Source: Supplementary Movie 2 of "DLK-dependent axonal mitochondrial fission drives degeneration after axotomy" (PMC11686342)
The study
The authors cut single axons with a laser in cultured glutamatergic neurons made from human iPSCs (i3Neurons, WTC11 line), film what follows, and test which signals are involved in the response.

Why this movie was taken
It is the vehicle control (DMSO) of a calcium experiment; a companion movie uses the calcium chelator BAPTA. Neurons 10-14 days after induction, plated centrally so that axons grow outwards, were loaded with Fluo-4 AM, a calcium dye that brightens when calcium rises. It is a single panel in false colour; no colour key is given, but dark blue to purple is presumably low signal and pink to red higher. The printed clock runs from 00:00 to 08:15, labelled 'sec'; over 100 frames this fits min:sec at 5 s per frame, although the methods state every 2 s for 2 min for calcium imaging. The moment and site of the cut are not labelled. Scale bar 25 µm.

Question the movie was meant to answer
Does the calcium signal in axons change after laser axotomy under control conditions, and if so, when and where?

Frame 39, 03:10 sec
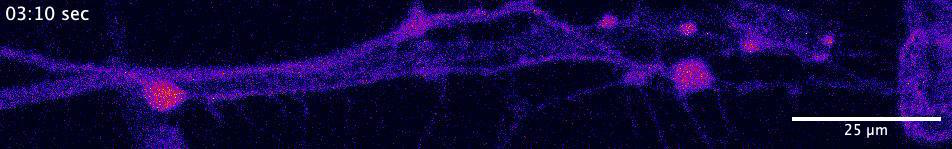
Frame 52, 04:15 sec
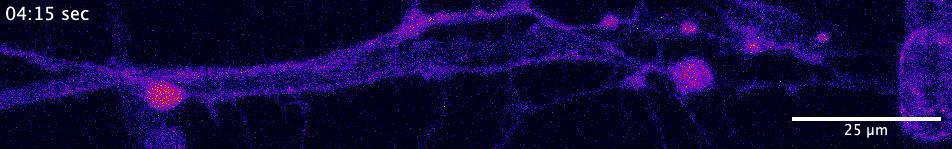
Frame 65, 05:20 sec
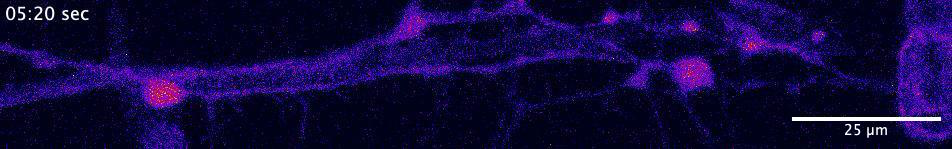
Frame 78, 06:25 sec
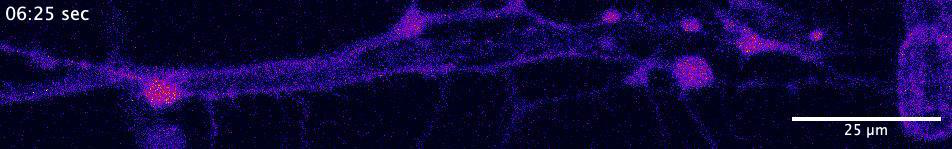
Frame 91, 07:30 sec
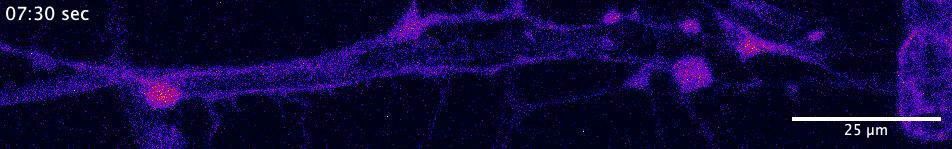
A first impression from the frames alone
Fine side processes appear and move on the far shaft while calcium is still raised. Frames show few or no distinct processes here just after the rise, then several thin ones projecting from the shaft from about frames 32-46. They lengthen, bend and change until the end. Shaft Fluo-4 is falling over this time, so their growing visibility is not explained by a brighter shaft. Inference: raised calcium or lost tension triggers filopodia or early collateral sprouts far from the wound, long before any growth at the cut end. Retraction fibres left by a shifting shaft, or processes drifting into focus, are alternatives.

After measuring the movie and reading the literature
Thin side processes move far from the cut
On one laser-cut human axon bundle, thin side processes 85-120 µm from the cut show up within seconds of the calcium dye brightening, and over the next minutes some truly lengthen and some shrink, but no movie here can show that the injury or the calcium caused this.

Whether the cut or the calcium caused these movements cannot be tested here: there is no uncut control, and the baseline is five dim frames. What follows is one bundle, six processes.

When an axon is cut, calcium floods it, and in this control movie the dye brightens the whole field in one step at frame 6. The first reader saw side processes emerge from about frame 28 and suspected distant sprouting. That onset is wrong: 6 of 6 bases are visible in frames 6-10, as soon as the shaft is bright. Whether they predate the cut is known for one, D (outer contrast 1.89 against null gaps of at most 0.34); C is suggestive, and the other four would be invisible at pre-cut dye levels. An earlier argument from near-base contrast failed its null and is withdrawn.

Some later movement is real. A's outer part is missing in frames 6-15, when the shaft is brightest, yet A doubles in length by frames 18-32 and later runs at least 7 µm to the image edge. B appears to lengthen and sweep into A at frames 60-75, though its peak length depends on threshold (8.4 or 5.7 µm). E and F lengthen, then shrink. No rise in number is clear.

Focus and retraction explain this poorly. Five reference structures stay at 0.81-1.06 of their earlier signal while A rises 3.35-fold, and the local swelling moves about 0.4 µm. But D dips as neighbours rise, so local tilt could account for the smaller changes.

Two facts favour a trigger. In 4 of 6 processes the outer signal rises together one to two minutes after the cut; in 2 of 6 it falls. Calcium is then high and falling, the condition that PMC9414478 links to filopodial extension. In Movie 7, stubs look longer at 10 minutes, but a pixel count did not support this. The BAPTA axon shows no movers, but is thinner and dimmer. Against a trigger, side filopodia form on uncut sensory axons too.

The paper does not discuss these processes. Supplementary Fig. 1 shows this field and plots only calcium. The peer-review file could not be read. What is left as new is only the place and timing.

My judgement: ordinary processes revealed by the dye and moving as they would anyway (0.60); a true injury-triggered bout 0.30 as a rival, and 0.25 in the partly synchronous form stated. A membrane marker, minutes of baseline and mock cuts would settle it.

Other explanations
1. Injury or calcium-triggered extension far from the wound: 0.30. For: A, C, E and F (4 of 6) rise at frames 18-33 while shaft calcium falls, and E and F then fall; Movie 7 stubs look longer at 10 min; none move in BAPTA. Against: B and D (2 of 6) fall in that window; one bundle; no uncut control; BAPTA axon not matched.

2. Focus change: 0.06. Five reference structures hold at 0.81-1.06 while A rises 3.35-fold, so a general focus shift is unlikely. Against my reading: D dips just as its neighbours rise, so a local tilt in one plane remains possible for the small changes in C, E and F.

3. Retraction fibres or loss of tension: 0.04. Where A-F sit, the swelling moves at most about 2.2 px down and 2.3 px along (0.4 µm), and the shaft edge a few px; processes are 4-9 µm. Against my reading: nearer the wound (x 400-560) the best registration shift is 6.7 px (1.1 µm) by the end, but most comes after frame 40, later than A's growth.

4. Noise or compression: excluded for A and D; not fully for B's peak length, which depends on threshold.

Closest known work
Nearest opened: PMC9414478. It states that in caged-calcium work (Lau, Zucker and Bentley 1999, its ref. 52) filopodia extended while calcium was declining, and cites 'low and rising or high and falling' as the permissive state. Same: extension while calcium falls. Different: no axotomy; epithelial cells or local uncaging. Lau 1999 itself was not read (the id I tried was not in the collection).

PMC8899016 (opened): mouse sensory axons form filopodia along the shaft without cutting; same structure, no injury.

PMC8706492 (opened): review citing Ziv and Spira 1997 and Gitler and Spira on calcium-induced growth cones after axotomy; same trigger idea, different structure.

PMC4559444 (not opened; abstract): calcium/calmodulin and dendritic filopodia.

Left as new: only the place and time, i.e. shaft processes about 85-116 µm from a cut within minutes, in a human axon bundle. No paper on exactly that turned up in 10 searches of an open subset.

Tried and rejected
Near-base pre-cut contrast as proof of pre-existence: withdrawn, because null gaps scale alike. Generic side-peak counter: unreliable in frames 1-5 (spread 2.34) and on the upper side, so no before/after count is claimed. Reach with unequal windows made all six seem to lengthen at once early on; equal windows do not support that. Edge-sharpness focus test: unreliable because bundle strands move; replaced by reference structures. Movie 7 off-shaft pixels (205 at 0, 434 at 10, 269 at 20, 513 at 70 min): the later noise peak exceeds the 10-min value, so it does not support the repeat.

